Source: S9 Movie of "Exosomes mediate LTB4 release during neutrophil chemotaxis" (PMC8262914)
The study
The authors use human neutrophils and PLB-985 cells, a human blood cell line differentiated into neutrophil-like cells, to ask how the lipid attractant LTB4 leaves cells and whether extracellular vesicles play a part in chemotaxis. They knock down two genes linked to exosome production in earlier work: Rab27a, and SMPD2 (which encodes neutral sphingomyelinase 1).

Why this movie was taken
To film the control and knockdown lines in an EZ-Taxiscan chamber with a high (saturating) dose of the chemoattractant fMLP, given as 1 µM; a companion movie uses 1 nM. Transmitted-light images with no fluorescent marker. Six labelled panels: top row, PLB-985 (parental), Rab27a Sh1, Rab27a Sh3; bottom row, NS shRNA (nonspecific control), SMPD2 Sh2, SMPD2 Sh4. Sh numbers are different hairpins. One image every 15 s for 45 min (179 frames). No clock or scale bar is visible in the frames supplied; the side holding the fMLP is not stated.

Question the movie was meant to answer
How do cells of each line move in this fMLP gradient, and do the knockdown lines differ from the controls in speed or direction?

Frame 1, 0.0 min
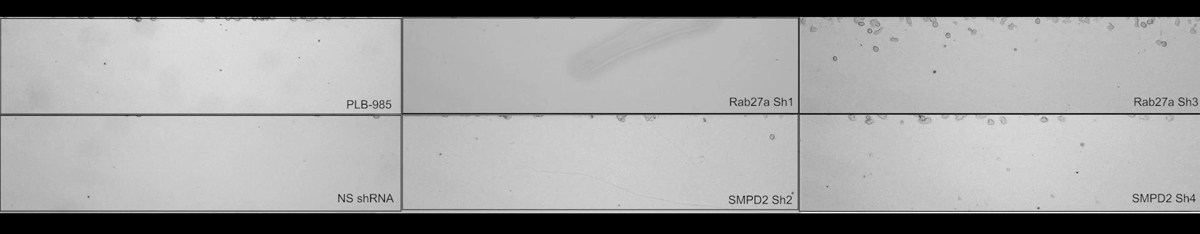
Differentiated PLB-985 cells crawl like neutrophils: fMLP binds the G-protein-coupled receptor FPR1, and Gi signalling drives actin assembly at a front while myosin II contracts the rear. In other work, stimulated neutrophils also make LTB4, which acts through BLT1 as a relay that recruits followers and strengthens the response. If LTB4 leaves in exosomes, losing Rab27a, which helps multivesicular bodies dock at the plasma membrane, or the SMPD2 enzyme, which makes the ceramide implicated in vesicle budding, could weaken that relay. The 1 µM fMLP tests whether a strong primary signal moves the cells regardless. It may also occupy most receptors and leave a shallow difference across each cell, so speed and direction need separate reading.

At the start, most visible cells sit along one long edge of each terrace, probably the loading side, leaving the space beyond nearly empty, so mass migration has not begun. Parental and NS shRNA cells barely protrude past that edge, and few if any Rab27a Sh1 cells show. SMPD2 Sh4 cells line it as rounded bodies, while many Rab27a Sh3 cells already lie inside. That head start could reflect loading or earlier movement; one frame cannot show faster migration. The small dark specks farther out are probably debris.

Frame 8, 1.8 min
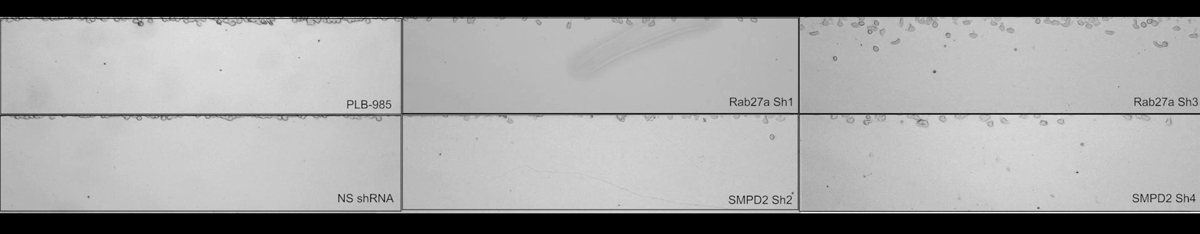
The parental and NS shRNA cells are now entering the terrace together. Over less than two minutes, their sparse protrusions past the loading edge become a nearly continuous row of cell bodies. Such joint entry suggests that fMLP has reached the edge and FPR1-Gi signalling is driving actin-based fronts into the confined space. It also fits an attractant source on the far side, though crowding behind the edge could add to the push.

The knockdown cells are responsive too. More SMPD2 Sh2 cells and a few Rab27a Sh1 cells appear along the edge, while Rab27a Sh3 and SMPD2 Sh4 cells change outline and mostly advance by less than a cell length, with newcomers squeezing in behind. Reshaping with so little travel probably reflects cells still polarising. The sparse Rab27a Sh1 row may mean slower entry or simply fewer loaded cells, and Rab27a Sh3's head start has not become a rapid advance. No line yet shows a clear defect in speed or direction.

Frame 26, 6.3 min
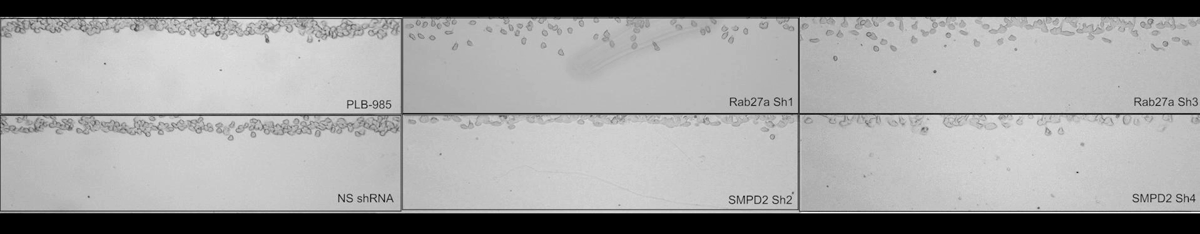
The control cells are now migrating as a dense cohort: parental and NS shRNA bands thicken from about one cell to several cells deep and advance steadily. In NS shRNA, gaps open behind the band by 6.3 min, so crowding from behind is unlikely to be the main drive; fMLP-driven crawling fits better.

Rab27a Sh1 cells also respond strongly. They enter steadily as separate cells, and their leaders reach about a third of the terrace, beyond the control fronts, so the sparse early row was not a lasting failure to enter. Rab27a Sh3 differs: newcomers fill in behind, but the cells already inside fall into two kinds. Several rounded ones do not move at all and are probably dead or stuck, while flattened ones crawl on, more slowly than most controls and at about a third of the Sh1 pace. The two hairpins do not yet agree on a Rab27a effect.

Both SMPD2 lines lag. Their cells look flatter and fainter, spreading along the edge, and their front reaches only about a cell length in, roughly half the control depth. They probably sense fMLP but turn spreading into movement poorly; stronger adhesion or lower cell density could also explain this.

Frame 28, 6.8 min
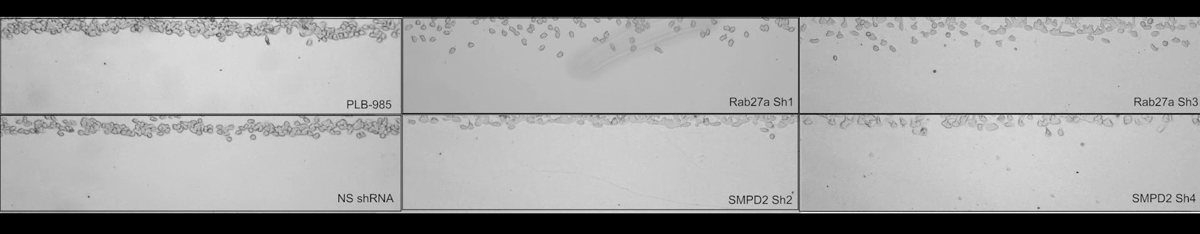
The cells keep crawling, but in half a minute none makes a decisive advance. Neutrophils in other studies often move about 10 µm/min, so half a cell length or less is roughly what this interval allows. The parental and NS shRNA bands keep their depth and edge forward only slightly, while a few Rab27a Sh1 leaders gain a fraction of a cell length away from the loading edge.

Cell shape changes more than position. Rab27a Sh3 leaders stay nearly in place, yet one turns from a compact outline into a notched one. At the SMPD2 Sh4 edge, a cell pulls clear of its elongated neighbour and becomes compact. Both knockdowns therefore still remodel their cortex, probably by actin protrusion and myosin contraction, so poor travel there does not mean the motile machinery is off. Weak polarity or slow detachment from the surface could each explain it. This interval is too short to separate the lines further.

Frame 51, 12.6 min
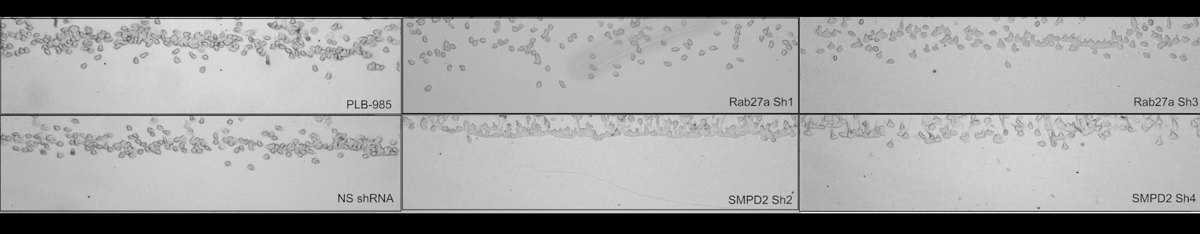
The cells now migrate persistently away from the loading edge. Parental and NS shRNA bands move deeper by nearly two cell lengths, leaving only scattered cells behind, and leaders break free. One parental leader gains roughly a cell length each minute on a nearly straight path, with a follower keeping pace. Saturating fMLP therefore still leaves usable direction, although following cannot separate LTB4 relay from a shared fMLP gradient.

Rab27a Sh1 cells disperse furthest, their leaders reaching about three-quarters of the way across. The Rab27a Sh3 band also leaves the edge, but its front gains only a little over one cell length. It closes up on the rounded bodies, which still have not moved, while flattened leaders ahead of it keep crawling. Thus neither hairpin blocks directed entry.

Both SMPD2 lines advance as well, but only by a cell length or so. Sh2 cells stretch outward as a compact fringe, and many Sh4 cells become wedges with broad fronts and narrow rears toward the loading edge. This correctly oriented polarity weakens my earlier weak-polarity explanation and favours slow rear release, perhaps from strong adhesion or insufficient myosin contraction; the movie shows neither directly.

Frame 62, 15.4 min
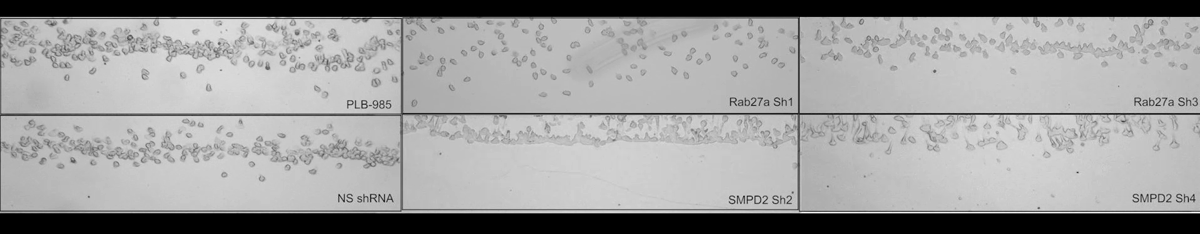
The controls keep crawling away from the loading edge, and their bands loosen as faster cells pull ahead of slower ones. A parental leader gains a little over two cell lengths on a nearly straight path, so its actin front stays oriented. Stragglers behind show that cells share a direction but not a speed. Rab27a Sh1 cells remain dispersed, and their deepest leader advances about as far but drifts sideways.

Rab27a Sh3 cells trail in position more than in pace. Much of the front stays joined as a ragged chain that gains about two-thirds of a cell length, and a lone leader ahead of it gains about as much. Control fronts gain only slightly more, and a typical control cell is no faster than a typical Sh3 cell. What Sh3 lacks is the fast leaders, so much of its lag probably dates from its slow start. The hairpins' disagreement still argues against a simple Rab27a effect.

SMPD2 Sh4 cells become teardrops, their bodies pointing down the terrace with thin tails toward the loading edge. Protrusion outpacing tail retraction supports slow rear release there, although adhesion to neighbours could also hold these tails. Sh2 cells also stretch, but their joined fringe gains as much as the Sh3 chain, so its rears must be following.

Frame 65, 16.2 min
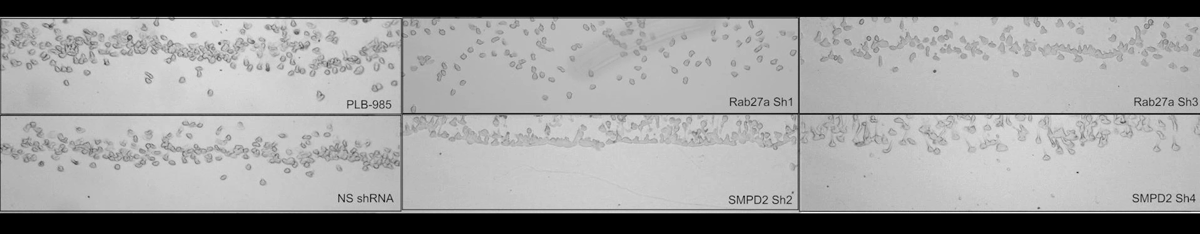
Over these 45 seconds the cells keep crawling without a change of behaviour. Most leaders in the parental, NS shRNA and Rab27a Sh1 lines gain up to about half a cell length away from the loading edge. One parental leader slows and a follower closes the gap until the two touch. Unequal speeds can therefore bring cells together as well as spread a cohort, and this contact need not reflect attraction by LTB4.

The lone Rab27a Sh3 cell stretches into a teardrop with a short tail toward the loading edge, then rounds up with the tail still present. Its front and rear both move forward by about a third of a cell length, so it can retract its rear while it travels.

SMPD2 Sh4 cells keep their tails, and one thin strand still joins two cells throughout. That strand gives some weight to adhesion between cells, alongside slow release from the surface. The Sh2 fringe gains about a fifth of a cell length, as much as the NS shRNA front, so staying joined does not stop it travelling.

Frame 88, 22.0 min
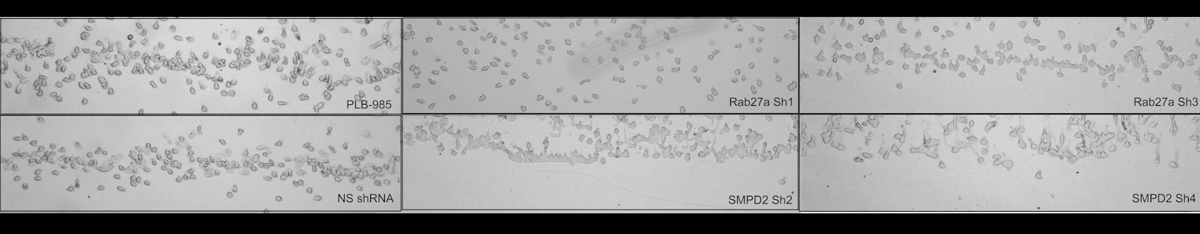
The control cohorts now spread out while their leaders finish the crossing. One parental cell crawls out of view at the far edge by 22 min and another arrives there, each gaining a little under a cell length per minute. The two parental cells that had touched part within a minute. The front cell keeps going while the other stalls after about 18 min and turns sideways, so that contact did not start lasting pursuit. Rab27a Sh1 leaders also reach the far edge. The Rab27a Sh3 chain loosens and its front gains about one and a third cell lengths, as far as the NS shRNA front, so this line is behind in position but no longer in pace.

The SMPD2 Sh2 fringe also moves on, unevenly, by about one to nearly two cell lengths. Its foremost stretch stays joined as clear ground opens behind it, so those rears release, and adhesion between cells does not prevent travel at the NS shRNA pace. In SMPD2 Sh4, two cells standing apart gain about one and nearly two cell lengths while still trailing long tails, which favours slow detachment from the surface, though the far ends of those tails may still hold other cells.

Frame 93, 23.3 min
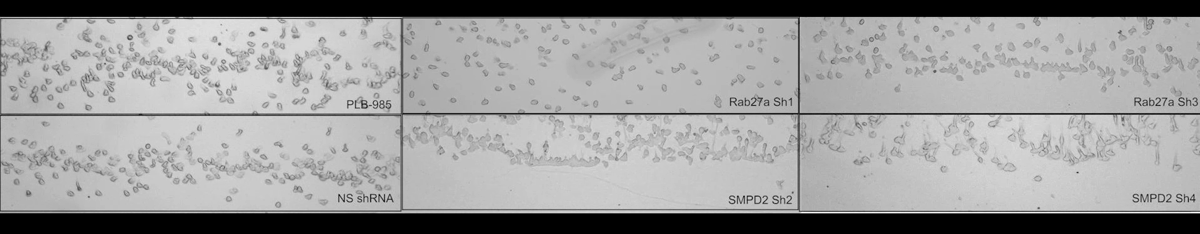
Cells in every line keep their established behaviour over this short interval, so the clearest events are in individual cells. In Rab27a Sh3, two touching cells behind the chain part as one crawls ahead and the other lags, stretching toward the loading edge. Farther along, a follower gains about half a cell length and draws level with the leader, which shortens and stalls. Cells sharing nearly the same gradient therefore still differ in motor output, probably through unsynchronised cycles of actin protrusion and rear contraction.

The Rab27a Sh3 chain advances less than a cell length, its cells joined side by side with separate pointed rears toward the loading edge. Each seems to keep its own polarity while contact limits dispersal. The SMPD2 Sh2 fringe looks similar and advances about as far, roughly a quarter to a third of a cell length, so joined fronts in two different knockdowns travel alike.

In SMPD2 Sh4, an isolated leader changes from teardrop to compact and edges forward, so it can retract its rear. Another keeps a long tail, making slow release variable rather than absolute.

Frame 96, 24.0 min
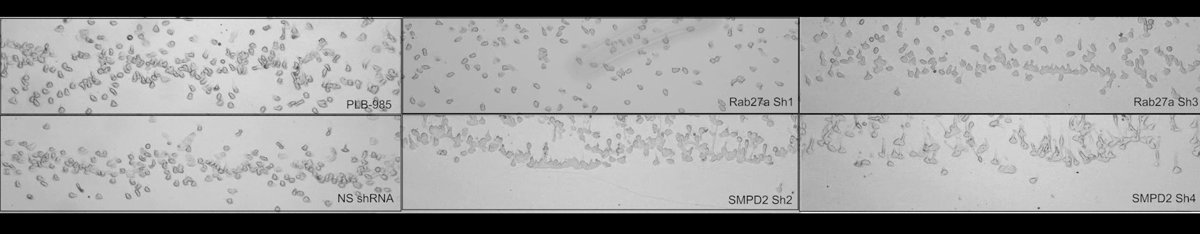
The cells keep crawling with the behaviour already described, and 45 seconds does not change how the lines compare. The clearest mechanics are in Rab27a Sh3, where a thin strand joining one chain segment to its neighbour is gone by the end, opening the gap between them. Contacts are therefore being released even while the rest of the chain holds together. Beside that gap, a chain cell pulls clear of a dark, stationary speck, so it is truly moving forward. Of two leaders side by side, one gains up to about half a cell length while the other shortens in place, another sign of unsynchronised motility cycles.

A follower behind the chain draws a compact rear into a point toward the loading edge, so it still builds the correct front-rear axis. In SMPD2 Sh4, one leader spreads sideways and the isolated leader hardly advances. Protrusion without net travel fits poor conversion of spreading into movement, but cannot separate adhesion from weak contraction.

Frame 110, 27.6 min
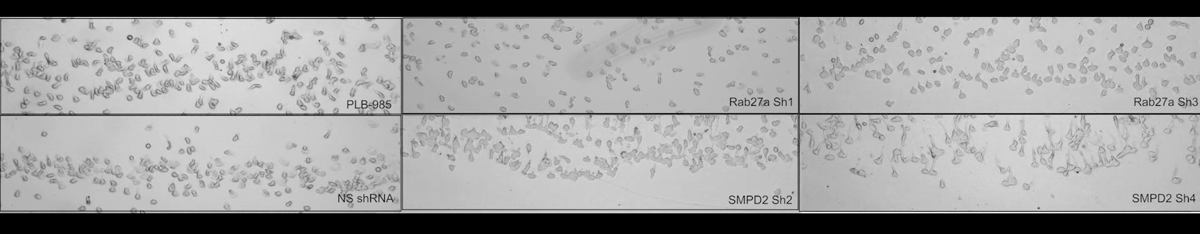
The Rab27a Sh3 chain now breaks up and its cells crawl as individuals. In one group beside the main chain, leading cells gain one and a half to two cell lengths in 3.6 minutes, past a speck that stays put, where the same cells had gained about one over a similar time. Their rears keep short points toward the loading edge and follow, so front protrusion and rear retraction are working together. The former chain itself gains less than one, no faster than before, and the typical Sh3 cell keeps its pace. Releasing contacts therefore frees some leaders rather than speeding the whole line. One pair still pulls out a thin strand between front and rear cell as they part.

The SMPD2 Sh2 fringe also splits into separate cells and edges forward by about a cell length, like the NS shRNA front. SMPD2 Sh4 leaders gain about a cell length at best and many still trail long tails, so slow detachment remains likelier there.

The control bands keep loosening. Rab27a Sh1 changes most: its typical cell now gains only about a tenth of a cell length per minute, under a third of its pace at 15 min. Receptor desensitisation, a flattening gradient or poorer traction could each explain this.

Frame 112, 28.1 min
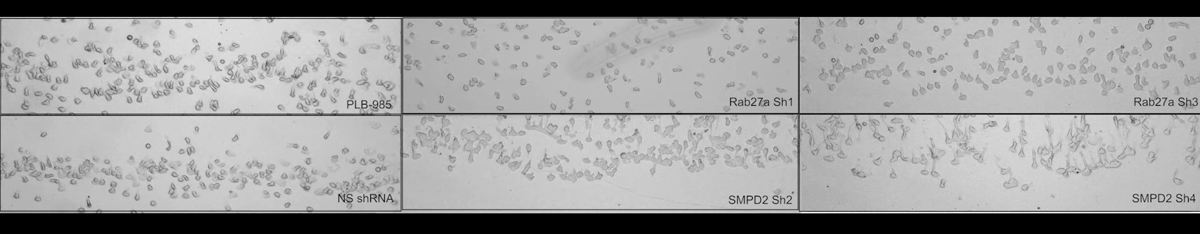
The cells keep crawling as before, and half a minute does not change how the lines compare. In Rab27a Sh3, leaders ahead of the chain gain only about a quarter of a cell length or less past the stationary speck. One widens sideways while keeping its short rear point, so the faster breakout of the preceding minutes is not uniform.

Contacts in the chain form as well as break. Two neighbouring Rab27a Sh3 cells converge until they touch, while the pair joined by a strand stays tethered. Its rear cell advances more than its front cell, so I was too quick to describe that pair as parting. A follower can catch up because it pushes harder or because the strand holds its partner back. Neither requires LTB4 attraction.

An SMPD2 Sh4 cell edges forward with its long tail still reaching toward the loading edge, again fitting slow rear release.

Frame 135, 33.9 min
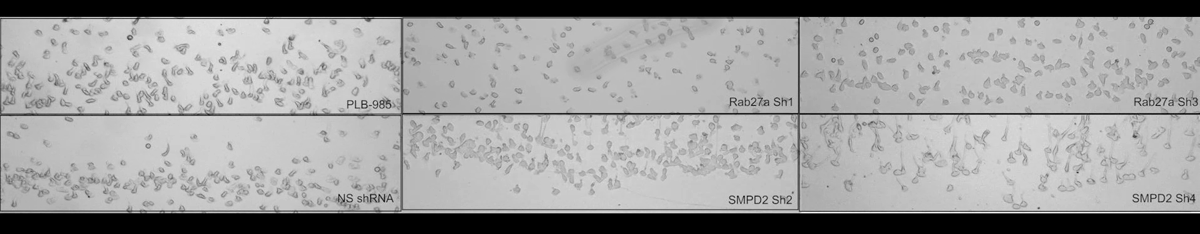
The NS shRNA cells show that directional information is still usable about half an hour in. New cells enter the nearly empty ground behind the main band and crawl away from the loading edge, with no crowd to push them. Two of them gain roughly two cell lengths after entry, touching, separating and touching again. A lone straggler farther along gains only about one in the whole interval, stretching near the end, so the newcomers close on it. This again fits unequal motor output, although LTB4 guidance cannot be excluded.

Rab27a Sh1 cells lose both pace and heading: few make clear headway, and those that move often wander sideways. Parental cells disperse toward the far edge, while one tailed cluster advances slowly as free cells pass it. Attachment to neighbours therefore probably slows control cells too.

Rab27a Sh3 cells keep their pace and spread farther across, and their foremost cell crosses at about 31 min, though one chain segment persists. The joined SMPD2 Sh4 row breaks into separate long-tailed columns, and a leader nears the far edge. The SMPD2 Sh2 band stays compact and edges forward, with a few cells ahead. Both SMPD2 lines remain behind but oriented, and now crawl at about the NS shRNA pace.

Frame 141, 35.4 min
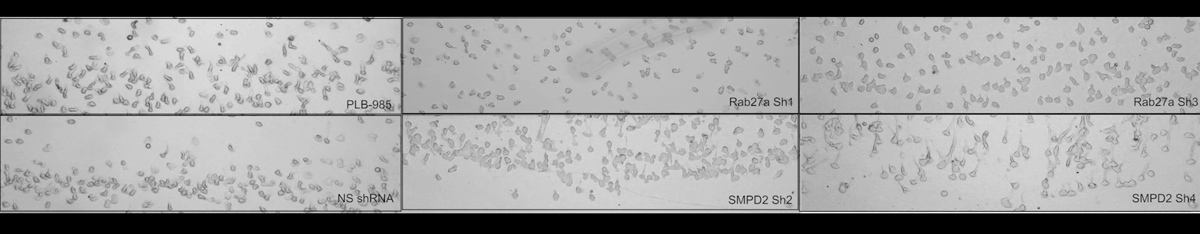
Rab27a Sh3 cells keep crawling away from the loading edge, presumably up the fMLP gradient, and contact still separates the faster from the slower ones. Over 1.5 minutes, most free cells near the front gain roughly half a cell length past a stationary speck, rear points trailing toward the loading edge. In one clump behind them, a cell just ahead is joined again by its neighbours, and the clump barely advances. Beside it, two touching cells come apart as one moves on with its rear drawn out and the other stays put.

Contact again arises from unequal motility: a front cell curls and stalls while its follower closes in, and another shortens against the cell behind. A cell lying crosswise lengthens along the migration axis, so it can still reorient, probably by repositioning its actin front. None of this requires LTB4 attraction.

The other lines show no new behaviour. SMPD2 Sh4 keeps its long tails and the Sh2 band edges forward at about the NS shRNA pace, so both stay behind in position. Most Rab27a Sh1 cells stay nearly where they were.

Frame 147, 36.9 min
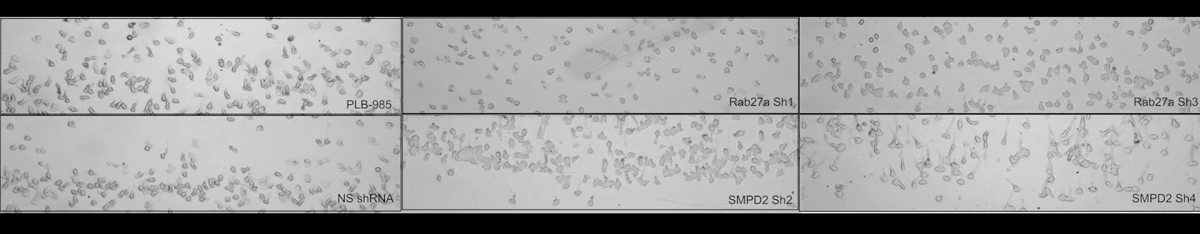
The Rab27a Sh3 cells keep crawling away from the loading edge, but neighbours still advance unevenly. Three leaders side by side gain about half a cell length together, each with its rear point behind. Farther back, the two touching cells finally part as one edges forward and sideways and the other stays put. In the clump, the gap closes to leave a broad mass with rear points, but it makes almost no headway, so its cells are probably spreading without coordinated traction.

Orientation is not perfect. One cell slips slightly back toward the loading edge as a neighbour comes alongside, while two elongated cells bend without travelling. Brief loss of front dominance could explain this, as could contact in the first case; neither shows LTB4 attraction.

A SMPD2 Sh4 newcomer leaves the loading edge, gaining most of a cell length as its broad body becomes compact, without a long tail. Slow rear release is therefore not universal in this line. The remaining comparisons are unchanged.

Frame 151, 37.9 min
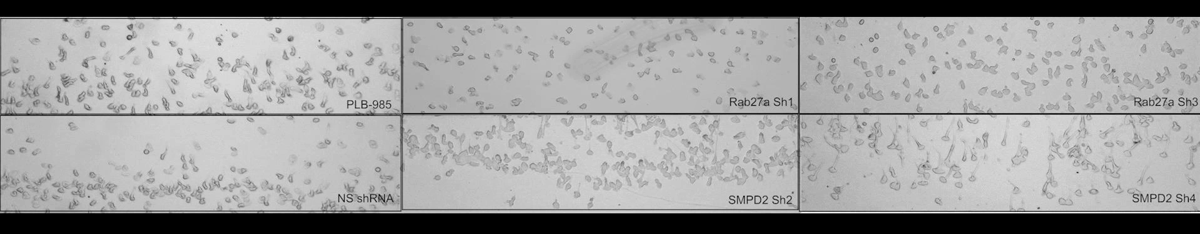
Rab27a Sh3 cells keep crawling toward the far edge, still making and breaking contacts as they go. The remaining chain segment splits within about a minute, and its right-hand pair edges slightly farther ahead than the left. The broad mass also resolves into separate outlines as its front cell narrows and extends ahead, though it is still touching the others. Its cells therefore keep individual polarity, so the stalled traction I suggested was brief.

Elsewhere a rear cell gains nearly half a cell length on a slower one until the two touch, and another closes on a broad cell that reshapes without advancing. Again, unequal motility suffices to explain these contacts without LTB4 attraction. Another leader stretches across the far edge, so crossings in this line continue despite its late start.

Near the SMPD2 Sh4 loading edge, a rounded cell changes outline but makes no headway. The comparison between lines is otherwise unchanged.

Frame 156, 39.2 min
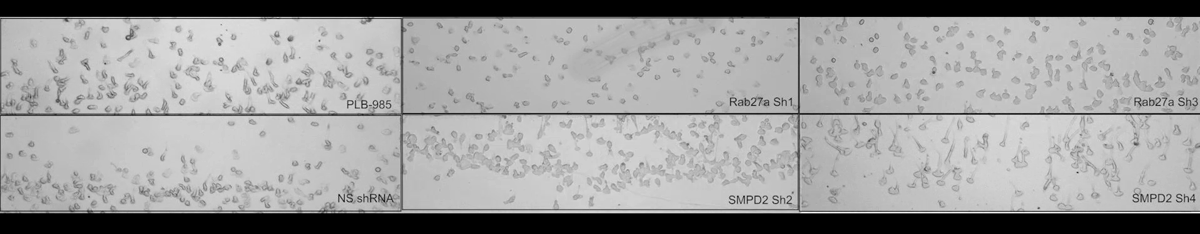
Rab27a Sh3 cells keep heading for the far edge, and most free cells gain up to about half a cell length past the stationary speck in 1.3 minutes. Near the loading side, an irregular, branched cell resolves into a teardrop with its narrow rear toward the loading edge and moves forward. Competing protrusions probably gave way to one dominant actin front, so gradient sensing is still usable.

Contacts keep changing. In a clump behind the front, the right-hand cell pulls away while the others stay joined by narrow bridges, their rearmost member hardly moving. To the right, an elongated cell advances until it touches a stalled cell ahead, while another closes in behind, making a short head-to-tail file. It resembles LTB4-guided streaming, but a stalled leader explains it equally well, and a separate neighbour edges past that leader.

The SMPD2 Sh4 cell near the loading edge goes from rounded to notched with little headway. The comparison between lines is unchanged.

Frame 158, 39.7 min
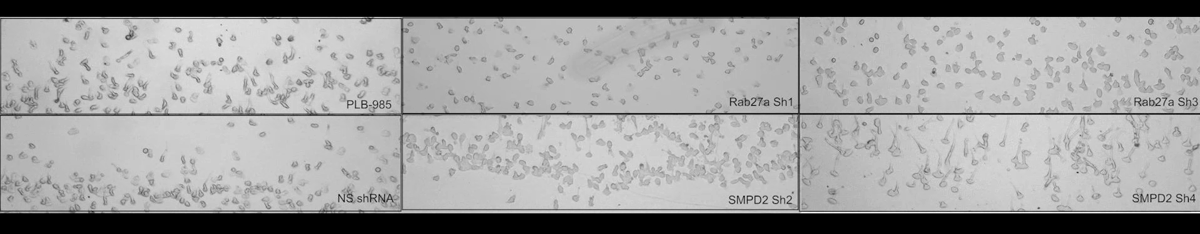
Rab27a Sh3 cells are still resetting their front-rear axes, while half a minute adds at most about a quarter of a cell length of travel past the stationary speck. One broad free cell narrows and lengthens along the migration axis with little net advance. It probably concentrates actin protrusion at one front while myosin narrows the rest. Nearer the front, a large mass draws away from its rear cell: the bridge thins, then a gap opens, so the contact releases as the mass shortens.

The head-to-tail file shows the opposite balance. Its elongated member becomes shorter and broader while still touching the cell behind, and its leading tip draws back slightly, whereas the neighbour alongside edges forward with a narrow rear. A clump joined by bridges barely moves.

The notched SMPD2 Sh4 cell near the loading edge lengthens and gains about a quarter of a cell length, so its stall is not permanent. The line comparison is unchanged.

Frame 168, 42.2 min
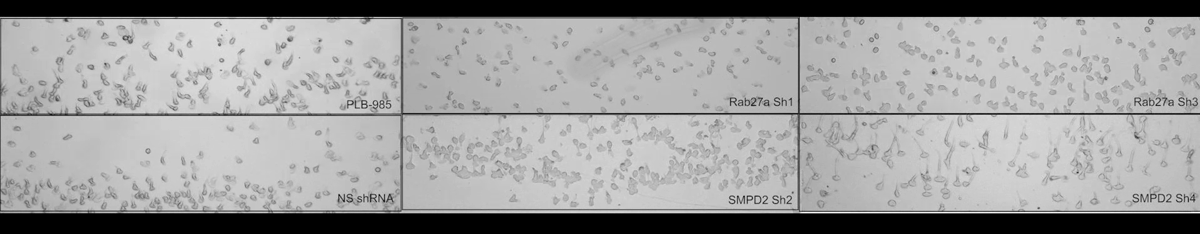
Rab27a Sh3 cells keep crawling toward the far edge, and one shows that a long tail need not stop travel. Its body gains about one cell length in 2.5 minutes while its thin tail tip follows by about two-thirds of one. The front outpaces the rear, yet the rear is still released, probably by adhesion turnover and myosin contraction. Long tails alone therefore cannot explain the SMPD2 Sh4 delay.

Nearby contacts move both ways. The large mass near the front splits into separate cells that spread apart, whereas another group draws into a compact clump with almost no headway. Another cell swings past the stationary speck and lengthens from it, as if its rear is caught there.

The SMPD2 Sh4 cell near the loading edge becomes a broad-fronted wedge, then more compact, gaining about a cell length. It resumes travel once a single front dominates. SMPD2 Sh2 remains a loosely joined band, so the line comparison is unchanged.

